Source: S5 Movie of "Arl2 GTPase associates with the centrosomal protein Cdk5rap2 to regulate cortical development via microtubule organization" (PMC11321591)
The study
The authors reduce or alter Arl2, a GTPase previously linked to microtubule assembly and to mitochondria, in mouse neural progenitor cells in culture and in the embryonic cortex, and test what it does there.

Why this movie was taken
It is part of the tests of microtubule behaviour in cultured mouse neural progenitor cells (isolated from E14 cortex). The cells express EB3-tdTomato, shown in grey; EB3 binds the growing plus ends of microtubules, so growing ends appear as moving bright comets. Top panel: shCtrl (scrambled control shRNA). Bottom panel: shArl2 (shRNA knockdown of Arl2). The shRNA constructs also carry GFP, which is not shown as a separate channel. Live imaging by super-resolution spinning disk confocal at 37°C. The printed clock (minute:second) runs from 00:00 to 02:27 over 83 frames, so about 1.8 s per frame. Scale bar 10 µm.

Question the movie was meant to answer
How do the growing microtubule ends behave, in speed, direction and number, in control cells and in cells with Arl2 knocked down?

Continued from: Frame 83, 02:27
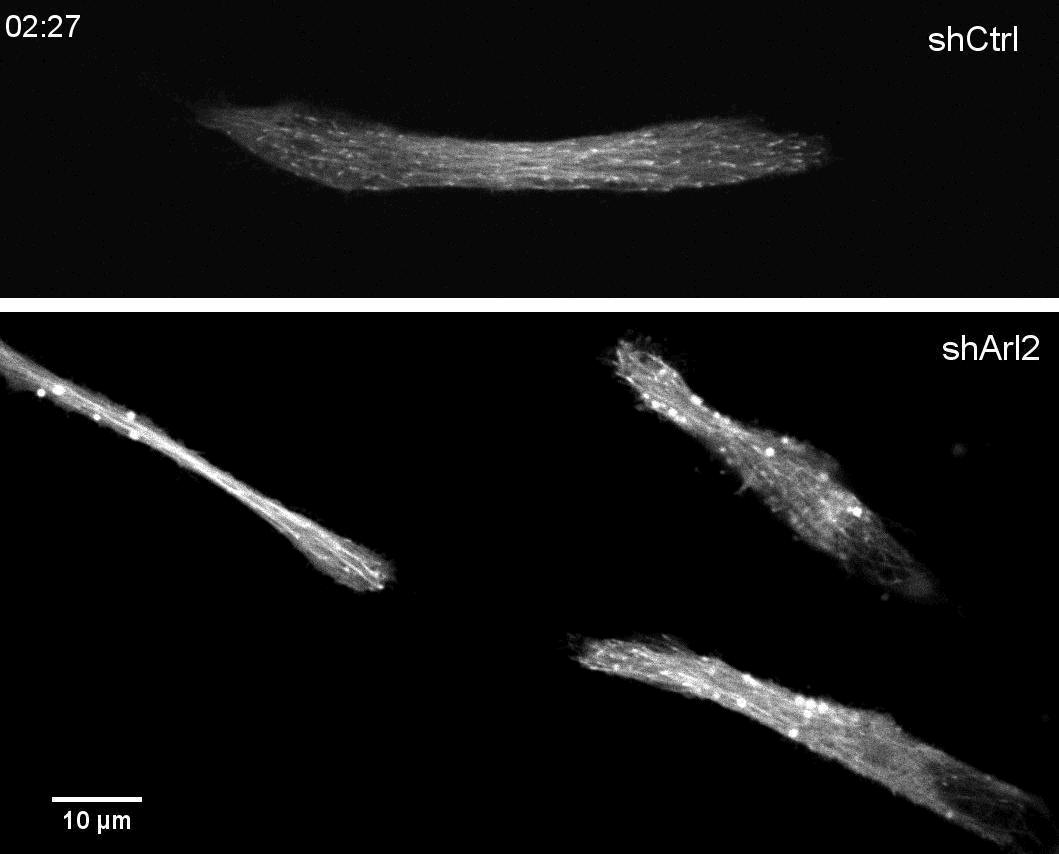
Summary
Microtubules in these neural progenitors form long tracks along the cell and grow at plus ends that EB3 marks only while tubulin is being added. The control cell kept a steady, constantly renewed array from 00:00 to 02:27. EB3 comets diverged from a zone in its broader part and ran outward to both ends at about 0.3 µm/s, while the outline hardly changed. In the tapered tip some comets curled along the margin, as near 00:50, and the number there rose around 01:15 to 01:24 and fell again by 01:33.

The three Arl2-knockdown cells kept long fibre bundles, especially in their narrow necks. Their plus ends still grew outward toward the narrow or rounded tips, but at only about 0.1 to 0.2 µm/s, and distinct moving comets were fewer. Arl2 with TBCD and TBCE forms a chaperone that maintains the soluble tubulin pool (PMC4574351), so scarce tubulin could slow growth. This movie does not test that, and a mitochondrial route remains possible, since ARL2 depletion lowers ATP in other cells (PMC4050054). Round bodies in the knockdown cells moved independently, unlike comets; a far-end streak ran inward at 1 to 2 µm/s at 01:15 to 01:19, too fast for a plus end here.

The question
The movie answers much of it, for the cells shown. Speed: comets advance at about 0.3 µm/s in control (0.2 to 0.36 by region) and about 0.1 to 0.2 µm/s in all three knockdown cells, roughly half or less, throughout the recording. Direction: outward in both. In control more than nine in ten traces in each half run toward the nearer end; in knockdown most run toward the narrow or rounded tips (about 80 to 95%), with mixed directions in the broad parts. Polarity is therefore largely kept. Number: moving comet traces per area are roughly half the control or fewer, but the size of the difference depends on how dim a comet is counted, and brighter EB3 along fibres could hide weak ones. Still-frame spot counts do not differ clearly. One control and three knockdown cells limit the comparison; more cells and Arl2 rescue are needed.

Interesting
1. Mobile round bodies are prominent in all three knockdown cells and nearly absent from the control cell. They may be lysosomes holding tdTomato, or EB3 aggregates, caused by Arl2 loss or by higher expression. Their mobility is fairly certain; their identity is not. Test with LysoTracker or LAMP1, matched EB3 levels and Arl2 rescue.

2. Growth slows while its outward direction persists, so Arl2 loss seems to affect elongation more than array polarity. I am fairly sure of the slowing in these cells, not of its cause. Another movie of this study agrees in direction: with EB3-GFP, comets move at about 0.1 µm/s in the Arl2-Q70L and Arl2-T30N cells and 0.19 µm/s in the vector control. Test by measuring soluble tubulin and ATP, and by restoring each separately.

3. In the narrow end of one knockdown cell, EB3 draws a loop at 02:23 to 02:27 round an EB3-free spot present since about 01:00. Microtubules may be skirting a vacuole or other organelle; confidence is moderate for the arrangement, low for the identity. Test with a microtubule-lattice label and organelle dyes in volumes.

